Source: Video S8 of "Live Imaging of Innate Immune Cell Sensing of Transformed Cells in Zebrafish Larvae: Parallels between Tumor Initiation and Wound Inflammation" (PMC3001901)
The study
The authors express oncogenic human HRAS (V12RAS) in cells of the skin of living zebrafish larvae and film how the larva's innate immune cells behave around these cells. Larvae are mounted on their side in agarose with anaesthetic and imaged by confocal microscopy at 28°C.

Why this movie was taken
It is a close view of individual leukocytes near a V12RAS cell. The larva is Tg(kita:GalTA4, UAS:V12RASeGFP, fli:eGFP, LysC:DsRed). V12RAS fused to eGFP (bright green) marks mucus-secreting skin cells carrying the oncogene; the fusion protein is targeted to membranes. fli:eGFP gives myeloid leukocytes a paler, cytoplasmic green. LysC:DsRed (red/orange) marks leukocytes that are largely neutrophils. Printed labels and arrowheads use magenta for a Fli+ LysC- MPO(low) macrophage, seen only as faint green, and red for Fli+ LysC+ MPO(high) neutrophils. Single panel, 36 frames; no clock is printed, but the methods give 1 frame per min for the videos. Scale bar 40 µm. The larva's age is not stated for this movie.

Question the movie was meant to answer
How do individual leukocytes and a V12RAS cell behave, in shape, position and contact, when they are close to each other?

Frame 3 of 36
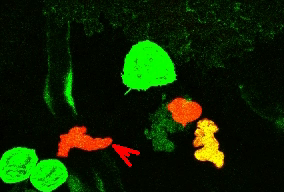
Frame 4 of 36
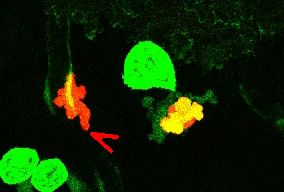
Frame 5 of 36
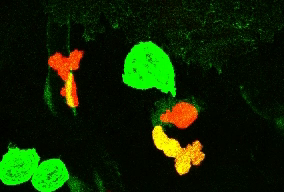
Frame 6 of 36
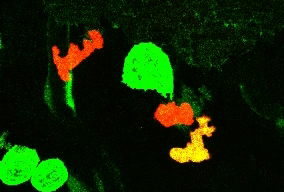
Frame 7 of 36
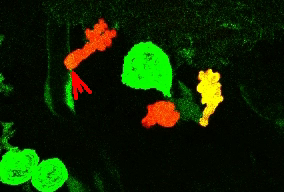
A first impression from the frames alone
The oncogenic cell builds a protrusion facing the leukocyte cluster and withdraws it as contact ends. Seen: the corner nearest the leukocytes sharpens at frame 4, lengthens and forks at frames 5-6 and shortens from frame 7. It becomes a thread meeting the neutrophil at frames 10-11 and retracts at frame 12 as the two separate. Its growth continues while one leukocyte crawls away and while the macrophage shifts past the tip, so it is not a simple pull by one departing cell. The inference is that the transformed cell takes part in the contact, either by directed protrusion or by adhesion that holds its membrane out.

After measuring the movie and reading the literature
Cancer-gene skin cell reaches toward immune cells
In one filmed case, a skin cell carrying a cancer gene grew a roughly 6-micrometre point toward neighbouring immune cells and lost it within about eight minutes; the original paper already describes such protrusions in this movie, and what drives them is untested.

What this movie cannot decide comes first. Whether the V12RAS cell reaches out, or is drawn out, needs many cells, a membrane-tagged control without RAS, and faster 3D imaging. None is available here. The one test I could run went against a simple contact cause.

The event itself is real, once, on one cell. The lower-right corner is blunt for three frames, extends 3.4 µm at frame 4, 5.4 at frame 5 and 6.2 at frame 6 with a forked end, then shortens and is gone by frames 11-13. Three thresholds give the same course. Cell area and position are steady, and the measured arc of one neighbouring V12RAS cell varies by at most 1.8 µm.

The rounded neutrophil is arriving, not leaving: DsRed signal is about 4 µm from the tip at frames 4-5 and adjacent from frame 6. So the first reader is right that a departing neutrophil is not pulling it. Macrophage green appears at the corner in the same frame as the process and stays at the tip in 7 of 7 frames, 4-10. An earlier macrophage touch at frame 2 was elsewhere and lost at frame 3, so order is unresolved.

Macrophage contact is not sufficient. In 23 of 23 frames from 14 to 36 the macrophage signal at that corner is as high or higher, yet no process exceeds 1.5 µm. Shortening also begins at frame 7 with both leukocytes still adjacent, so 'withdraws as contact ends' holds only for the final loss. Three thinner processes arise on other faces of the same cell, so only 1 of 4 counted faces the cluster.

Of 5 other movies opened, only Video S9 shows V12RAS membrane linked to leukocytes: 2 threads, both lengthening as the leukocyte moves off. S10 shows no clear match in 8 sampled frames; S3, S5 and S7 are too coarse.

I lean to membrane held or drawn out at a contact (about 40%, inferred), with directed protrusion (30%) and chance filopodia (25%) close behind.

The authors already report it. Their text and movie legend say transformed cells and leukocytes extend protrusions towards one another, and Figure 5A shows the forked process with an arrowhead where the macrophage process meets its tip. Macrophages pulling membrane from skin cells is known from airinemes. What remains new is a time course for one event, and the later contact without a process. Interest is low.

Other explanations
(a) Active protrusion directed at leukocytes, close to the authors' wording (about 30%). For: grows while the neutrophil closes in (tip-DsRed 4.3 to 1.2 µm, f4-6); forked end; no leukocyte seen leaving the tip with it. Against: n = 1; not repeated during 23 later frames of contact.
(b) Undirected filopodia that happen to meet leukocytes (about 25%). For: 3 other thin processes on other faces of the same cell: lower left f3 (3.5 µm), right f30-32 (about 3 µm), upper left f33-36 (4.5 µm at f35); so 1 of 4 processes counted is the one facing the cluster. Against: that one is wider-based, and leukocytes had passed some of the other sites.
(c) Drift, focus, threshold, bloom or overlap (about 5%). Against: checks.
(d) Pull by the neutrophil alone: unlikely, as it is about 4 µm away in projection at f4-5.

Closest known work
Nearest: PMC3001901 (source, opened): same event and same reading. What is left as new is only the measured time course and the later contact without a process.
PMC7479939 (airineme review, opened): skin macrophages nibble and pull xanthoblast blebs into filaments; shared idea of macrophage-drawn membrane in zebrafish skin; differs in pigment cells, far longer filaments and no oncogene.
PMC5821457 (opened): microglia extend and retract processes on AKT1+ brain cells; the immune cell is the active partner.
PMC8120001 (opened): counts leukocyte contacts with HRASG12V goblet cells; the passages read describe no target-cell protrusion.
PMC7226149 (review, opened): word search for tether, protrusion, filopodia found only a reference title.
PMC6685703 (abstract only): calcium and ATP in AKT1+ cells drive microglial contact.

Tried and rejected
My earlier reading that the macrophage sets the lifetime of the process: rejected by a check. My earlier statement that macrophage contact came first: withdrawn, since the f2 touch was elsewhere and lost at f3. Automatic centre and tip finding replaced by a fixed centre. Drift, threshold and bloom rejected. Neutrophil-only pull unlikely. A strict 'only toward leukocytes' rule rejected: 3 of 4 processes lie on other faces. S3A as control rejected: cytoplasmic eGFP at low magnification. Search for tumour-cell protrusion before leukocyte contact gave nothing relevant.

